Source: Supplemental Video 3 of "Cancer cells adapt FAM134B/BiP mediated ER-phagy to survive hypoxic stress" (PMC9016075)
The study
The authors use MCF-7 human breast cancer cells to ask how cancer cells handle endoplasmic reticulum (ER) stress and autophagy under hypoxia, produced with 500 µM cobalt chloride or 1% oxygen.

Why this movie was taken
The text does not cite Video 3, so its content is inferred from the methods and neighbouring videos. It is probably one of the live recordings of MCF-7 cells transfected with GFP-WIPI-1 (green, an autophagosome marker) and possibly mCherry-ER-3 (an ER marker, calreticulin-KDEL). Only green signal is evident in the first and last frames. Whether the cell is untreated or treated with cobalt chloride (or otherwise) is not stated. It is a single fluorescence panel with no labels, clock or scale bar. The methods give one image every 20 min over 24 h on a Leica SP8 confocal or THUNDER microscope, but this file has only 33 frames, so its real timing is unsure.

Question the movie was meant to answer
How is the green autophagosome marker distributed in the cell, and does its distribution or brightness change over time?

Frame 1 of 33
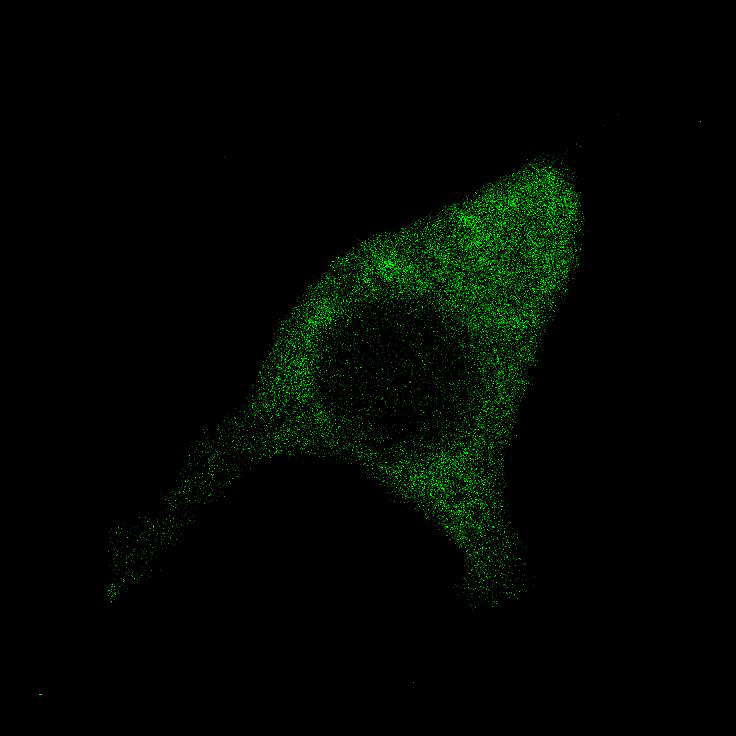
This is a single MCF-7 breast cancer cell, probably expressing GFP-WIPI-1, which senses an early step of autophagy. In other work, when autophagy starts, the class III PI3-kinase VPS34 makes PI3P on ER-associated membranes. WIPI-1 binds this lipid, so it leaves a diffuse cytosolic pool and gathers into puncta where phagophores form, then mature into autophagosomes. Hypoxia and ER stress can both drive this switch, and the movie should show whether WIPI-1 stays dispersed or collects on membranes. The treatment is not stated, so this cell cannot be assigned to control or cobalt chloride.

At the start, most WIPI-1 appears dispersed through the cytoplasm. It fills the broad lobe on one side of the nucleus and thins out in the two attached processes, where the cell is presumably flatter. The nucleus largely excludes it, leaving a dim oval. A few diffuse denser patches lie beside the nucleus and in the lobe; they could be PI3P-rich, ER-associated membrane or simply thicker cytoplasm. No sharp, rounded puncta stand out, although the fine grain is probably photon noise from a weak signal and could hide small ones. The cell is spread and intact, with no blebbing, and there is little sign yet of strong autophagosome formation.

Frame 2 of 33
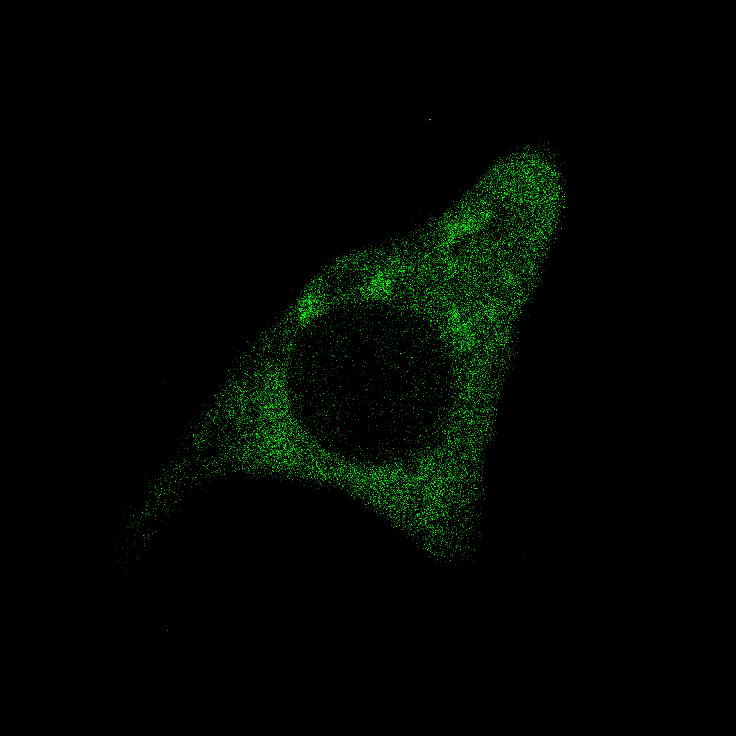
The cell is remodelling its shape while most WIPI-1 remains cytosolic. The shorter process has drawn back toward the cell body, the broad lobe has narrowed, and the nucleus has shifted toward the base of the long, thin process, where cytoplasm now fills in. Actomyosin contraction with loss of adhesion at the shorter process would probably produce this, as in ordinary slow movement of a spread cell, and it need not mean stress.

WIPI-1 looks somewhat more concentrated in patches against the nucleus. Two that were faint before are now more compact, and another has appeared on the nuclear side facing the lobe. Their position suits perinuclear ER or Golgi-associated membrane, where WIPI-1 could be binding PI3P, but they are still broader and softer than typical autophagosome puncta. The nuclear edge is also crisper, so a small focus change could contribute. One interval cannot establish that autophagy is rising.

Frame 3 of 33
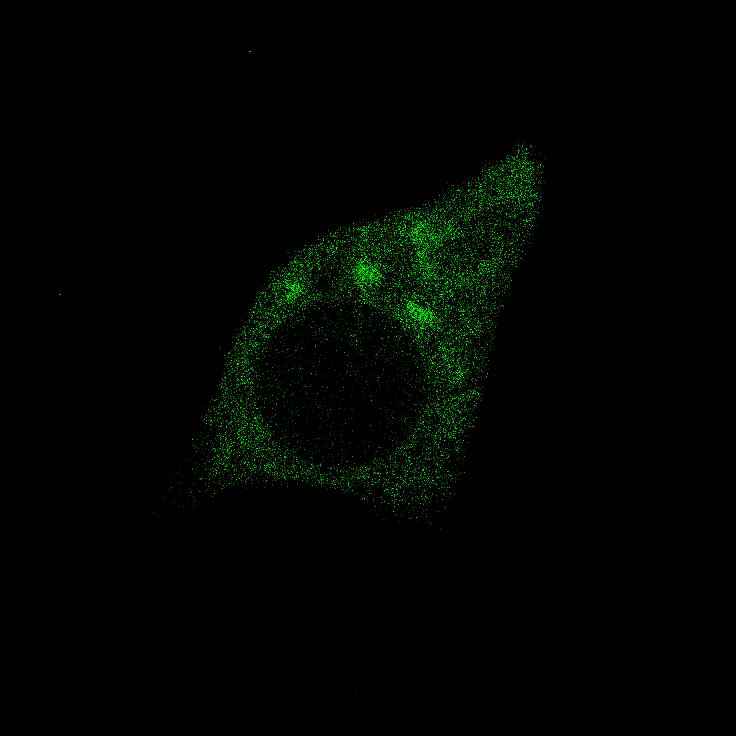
The cell is pulling in its extensions and rounding up slightly, while part of the WIPI-1 stays gathered in a few perinuclear patches. The long process has shortened and faded to a faint trace, the opposite corner has drawn up toward the nucleus, and the lobe tapers to a point. Continued actomyosin contraction with adhesion release would explain this, although a higher focal plane would also lose the thin margins.

The three patches seen earlier beside the nucleus appear to persist and move with it. The one facing the lobe is now tighter and stands out more, while the surrounding cytosol looks dimmer. WIPI-1 may be shifting onto PI3P-rich membrane, but bleaching or focus could contribute to the dimming. In other cells a phagophore grows within minutes (PMC9562894), but WIPI-1 can also stay on finished autophagosomes (PMC4493456), and when autophagy is induced it forms large perinuclear structures as well as small dots (PMC3543385). Patches this broad and lasting are therefore more probably clustered autophagic, endosomal or Golgi-associated membranes than single phagophores. Most WIPI-1 remains dispersed.

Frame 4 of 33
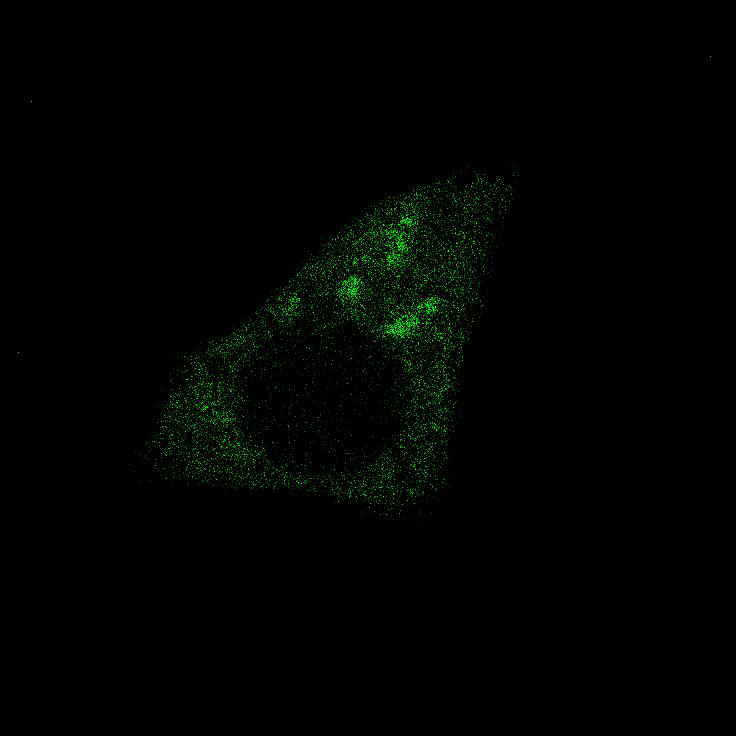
The cell now seems to be shifting away from its lobe rather than simply rounding up, as I suggested at the last frame. The lobe's tip has drawn in while cytoplasm has spread into a broad corner on the far side of the nucleus, and the nucleus has moved slightly that way. Actin-driven protrusion there, with contraction at the lobe, would probably produce this.

WIPI-1 membranes on the lobe side of the nucleus are becoming more distinct. The patch against the nucleus has lengthened and has a smaller spot beside it, and the diffuse patch within the lobe has resolved into a short chain. The outermost perinuclear patch has weakened, so the gain is not uniform. The cytosol is dimmer while the main patches hold their brightness; bleaching alone should dim both, so some WIPI-1 may be moving onto PI3P-rich membrane. A focus shift could also contribute, and Golgi or endosomal clusters remain possible.

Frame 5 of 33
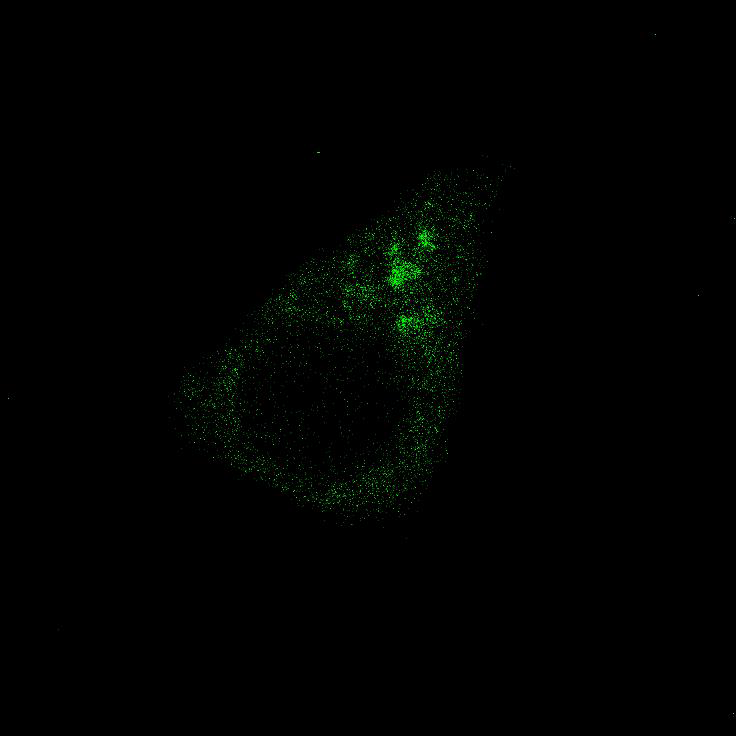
WIPI-1 membranes are regrouping within the lobe rather than increasing everywhere. The short chain there has given way to a compact, bright cluster with a smaller spot beyond it, while the patch between the lobe and the nucleus has faded to a haze, the outermost one is nearly gone and the one against the nucleus has shrunk. The cluster could be fresh WIPI-1 recruitment to PI3P, or existing membranes moved together, perhaps by dynein toward a Golgi-centrosome region. The interval is too coarse to tell whether the faded patch joined it, lost its WIPI-1 or left the focal plane.

The cytosol has dimmed again, but with some patches fading too, bleaching or a focal shift explains at least part of this, so net recruitment remains unproven.

The broad corner beyond the nucleus has retracted into a rounded margin, so my suggestion of directed movement away from the lobe now looks weak; fluctuating protrusion and contraction fits better.

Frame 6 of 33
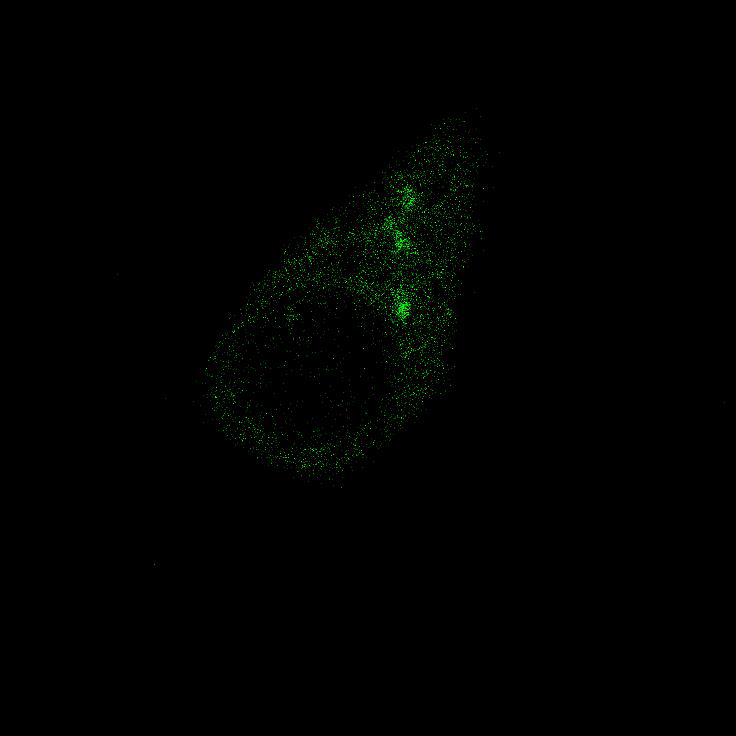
The cell is extending its lobe and drawing up its opposite side, so it now forms a teardrop with the nucleus in the rounded end. Actin-driven protrusion at the lobe with actomyosin contraction behind would probably produce this. It reverses the lobe's earlier retraction, which fits fluctuating motility; without a fixed reference, some of the overall displacement could be stage drift.

The WIPI-1 membranes travel with the cytoplasm around them. The two lobe clusters advance with the lobe while the one against the nucleus moves less, so the three spread into a line. Together they hold only about half as much WIPI-1 as at the last frame, and the main lobe cluster loses most, shrinking to a narrow, kinked patch. The nuclear one contracts to a tighter spot that is now the brightest. The cytosol between them keeps its brightness, so bleaching cannot explain the loss; PI3P turnover, dispersal of grouped membranes or movement out of the focal plane is more likely. The compact lobe cluster of the last frame was therefore short-lived at that intensity, and most WIPI-1 remains cytosolic, with no net rise in autophagy.

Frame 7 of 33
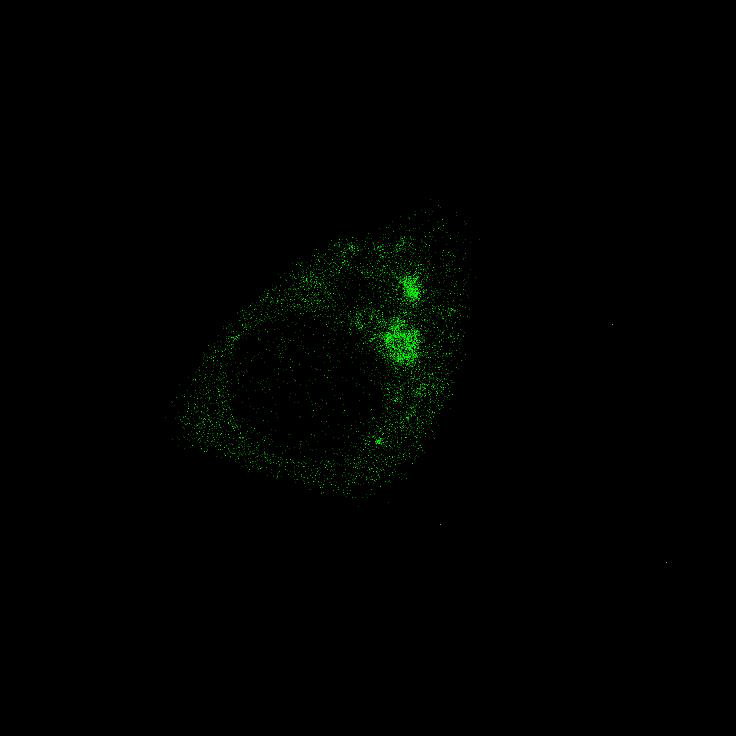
WIPI-1 collects strongly on membranes again: clustered signal roughly doubles in one step, the largest single gain so far. The patch against the nucleus has grown into a broad, rounded, bright cluster, and a second compact one sits at the base of the lobe. The three earlier patches may have become two by merging as the lobe pulled back, but the signal is about twice their sum while the surrounding cytosol barely changes. New PI3P and WIPI-1 recruitment would produce this. However, the total only returns to about what the clusters held at frame 5, so membranes that had slipped out of the focal plane may partly have come back.

Judged against the nucleus, the large cluster is probably a few micrometres wide, too big for one typical autophagosome. Grouped phagophores, swollen PI3P-positive endosomes or an aggregate of the overexpressed marker would fit; in other cells WIPI-1 also forms large perinuclear structures when autophagy is induced (PMC3543385). A tiny, sharp spot at the far end of the nucleus is a better match for a single phagophore, if it persists.

The lobe has retracted and the opposite corner has spread again, supporting fluctuating motility.

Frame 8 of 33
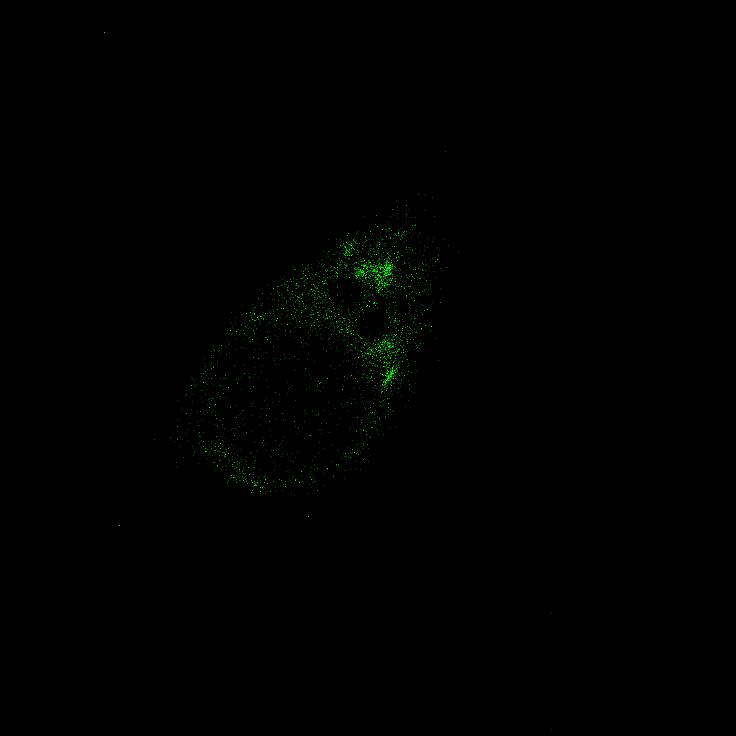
The large WIPI-1 cluster against the nucleus has not lasted. It has broken down into a soft haze with a short, bright streak along the nuclear edge and has lost most of its signal. The lobe cluster has spread into an irregular patch with a side arm but keeps nearly all of its WIPI-1. WIPI-1 may have come off the nuclear cluster as PI3P was turned over, or the grouped membranes may have dispersed. The cytosol has dimmed by about a third and the cell outline is smaller, so bleaching or a focal shift probably contributes. Neither, acting evenly across the cell, would strip one cluster and spare its neighbour, so part of the loss is probably local. The tiny spot beyond the nucleus is gone, so its identity stays open.

Two round compartments that exclude WIPI-1 now stand out between the clusters and the nucleus; one was only hinted at before. They could be vacuoles, swollen endolysosomes, dilated ER or lipid droplets. The clusters lie near them without clearly coating their rims, which argues against WIPI-1-rich swollen endosomes here.

The opposite corner has drawn in again, continuing the fluctuating motility.

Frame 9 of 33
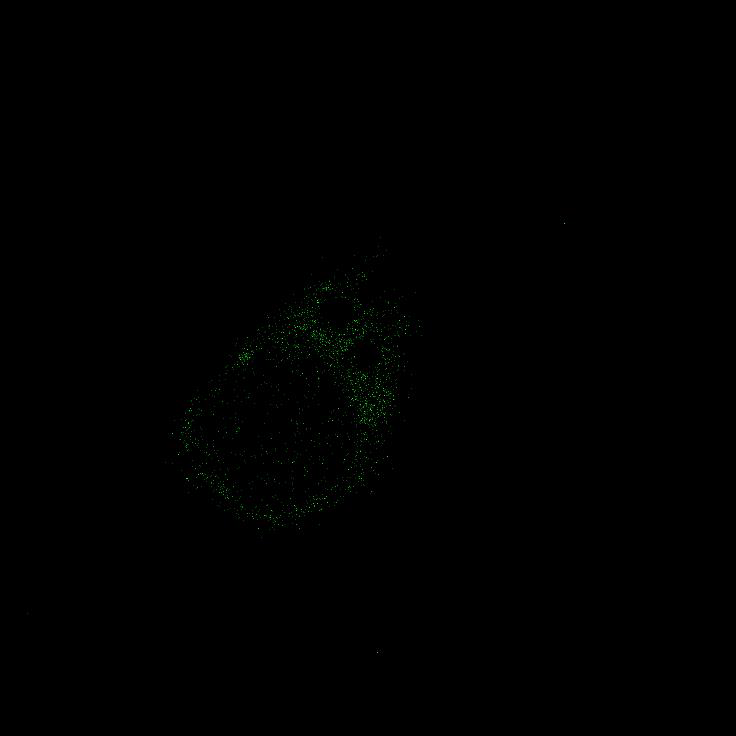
WIPI-1 no longer holds any broad, bright cluster: the lobe cluster is gone and the streak along the nuclear edge has dissolved into a broad haze at the same place. The likely biology is loss of PI3P, by turnover or phosphatases, releasing WIPI-1 to the cytosol, or scattering of grouped membranes. The cytosol does not brighten in return but falls by about half, so bleaching or a focal shift must account for part of the loss.

The two WIPI-1-excluding compartments persist at similar size and move with the nucleus and surrounding cytoplasm, so they are real structures rather than chance gaps. They remain clearly outlined, which argues against a large focal change, although clusters slightly above or below them could still be missed. Their rims remain unlabelled, and their identity is open.

A small, compact WIPI-1 spot has appeared at the cell margin beside the nucleus and is now the brightest point in the cell, several times brighter than the cytosol. It could be a single phagophore or a tight group, like the tiny spot at frame 7, though so weak a signal needs a second sighting. The cell remains rounded around its nucleus, with no blebbing, and its lobe is now thinly labelled. So far, WIPI-1 clustering has been episodic, not a sustained rise.

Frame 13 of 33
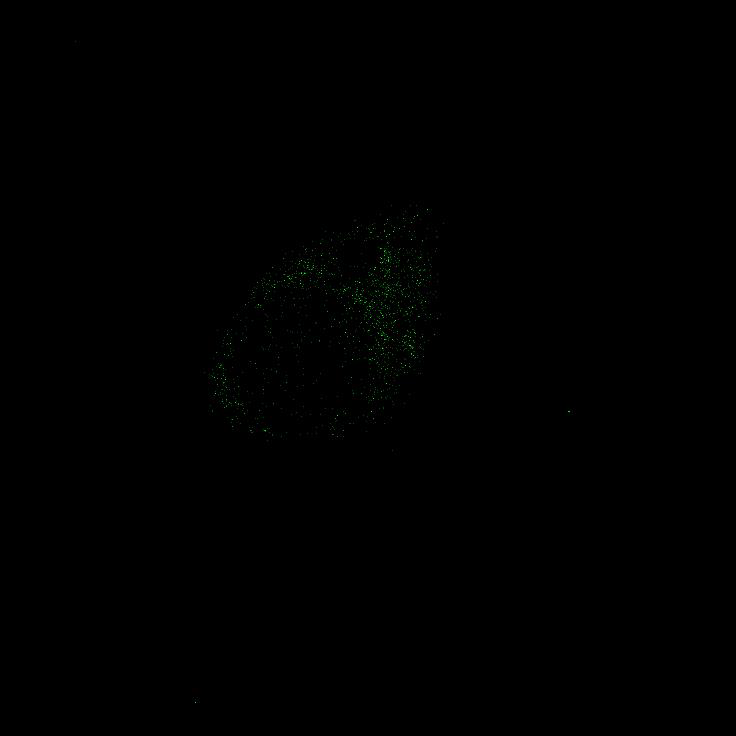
WIPI-1 gathered on membrane once more and then dispersed, so its clustering still looks episodic. The haze along the nuclear edge first condensed into a bright cluster just beside a WIPI-1-excluding compartment. It next broke into two weaker patches, then one small one, and now the lobe holds only diffuse, slightly uneven signal. A burst of PI3P production followed by turnover would fit, as would membranes grouping and scattering or crossing the focal plane. The recurrence on this side of the nucleus suggests a preferred membrane region, perhaps ER- or Golgi-associated, but the cluster is too broad to be one autophagosome.

The cell's two excluding compartments, still separate and touching or nearly so at frame 10, give way by the next frame to a single round one about a third wider. Two equal vesicles that fuse and keep their volume would widen by about a quarter, so fusion is likely, as vacuoles, endolysosomes or lipid droplets can do. One leaving the plane while the other swelled or came into better focus would look similar. Its outline is fainter by the end.

The nucleus and cytoplasm have shifted steadily toward the lobe, which is broad again. This could be slow migration, though stage drift is possible. The cell remains intact, without blebbing.

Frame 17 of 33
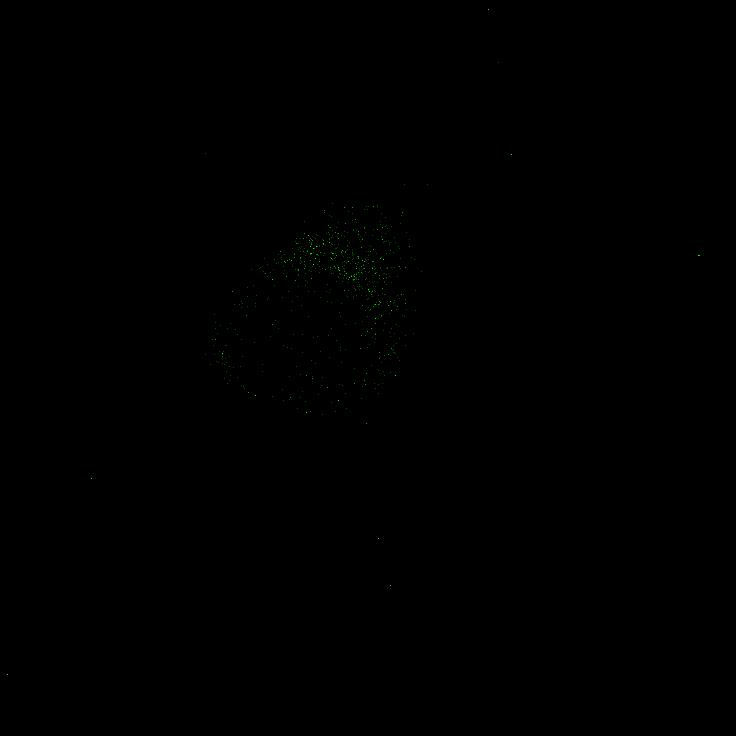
The cell makes one brief, compact WIPI-1 spot, but most WIPI-1 stays dispersed. The signal first gathered loosely in the lobe beside the nucleus. A small, sharp spot then lit up within it for a single frame and was gone by the next. It is tighter than the broad clusters and larger than the isolated noise specks, and in size and contrast it resembles the small single-frame spots at frames 7 and 9. It is therefore another fair candidate for a phagophore where VPS34 has made PI3P. Its brief life would fit WIPI-1 leaving as the membrane matures, although a vesicle crossing the focal plane would look the same.

The remaining WIPI-1 forms a faint crescent on the lobe side of the nucleus, where cytoplasm is probably thickest. The signal drops most at the last step, around the rest of the nucleus too, which suggests bleaching or defocus more than a biological loss. The last excluding compartment is no longer distinguishable, so its fate is open. The lobe's pointed corner has drawn in, leaving a rounder cell without blebbing.

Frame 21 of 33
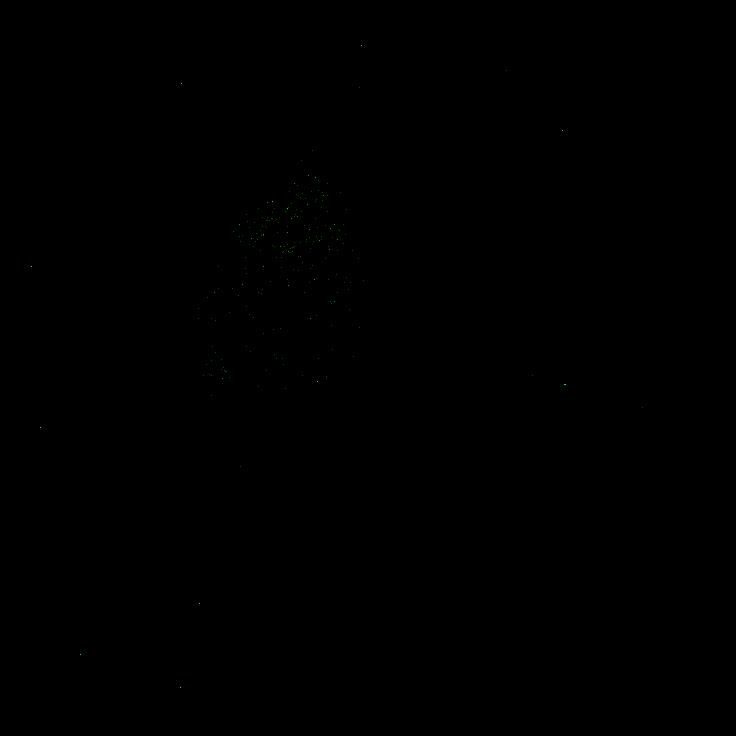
The cell draws its lobe out to a point again, becoming a narrow teardrop with the nucleus at the blunt end, while WIPI-1 remains dispersed. The crescent beside the nucleus briefly splits into two loose patches, then spreads through the lobe as it extends. No compact spot forms, so this looks like WIPI-1 following the cytoplasm, which is probably thickest there, rather than binding new PI3P. The renewed extension again fits fluctuating actin protrusion and contraction, not lasting rounding.

WIPI-1 signal falls by more than a quarter at the first step, holds fairly steady for two more frames, then falls by more than half across the whole cell at the last step. Gradual bleaching alone would not give so abrupt a drop; the cell moving partly out of focus is more likely. Leakage of cytosolic marker through a damaged membrane is possible, but the remaining signal still traces the teardrop. With so few photons left, small phagophores could go undetected, so the absence of puncta says little about autophagy now.

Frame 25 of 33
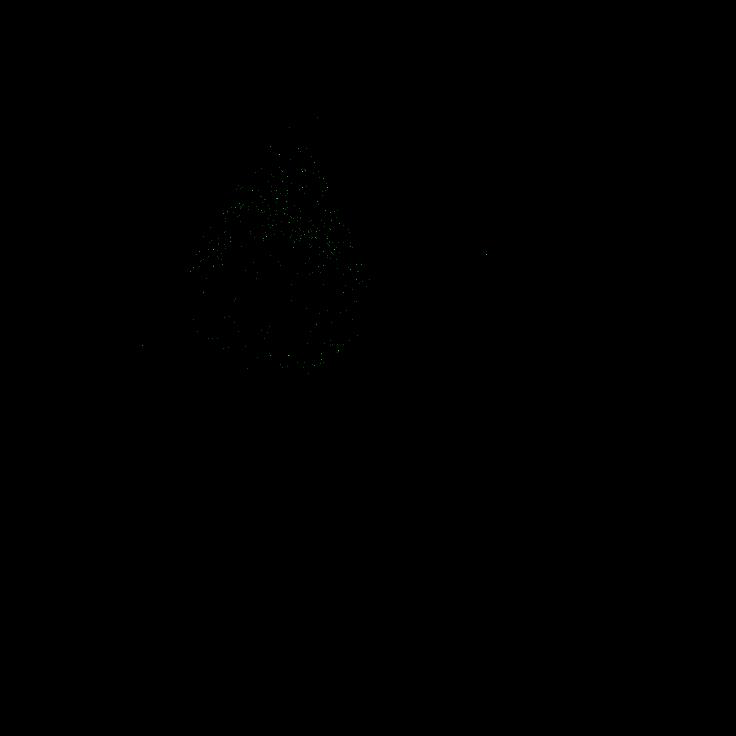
The cell keeps its cytosolic WIPI-1 and stays intact. Signal partly recovers after the sharp drop, first in the lobe and then around the whole nucleus, before easing again. Marker that had leaked through a damaged membrane would not return this way, so the earlier drop was more probably a focus change, and leakage now looks unlikely.

The cell broadens at its nuclear end while keeping a shorter, pointed lobe. WIPI-1 now outlines a large, round, dim nucleus with a thin cytoplasmic rim, thickest on the lobe side. The cell could be rounding up around its nucleus, or the focal plane may now cut nearer the nucleus's widest level; the recovery in signal favours some contribution from focus.

WIPI-1 in the lobe shifts from a loose central patch to a band along the nuclear edge, then thins out, but no compact spot persists. It probably follows the thickest cytoplasm rather than new PI3P, though the weak signal could still hide small phagophores.

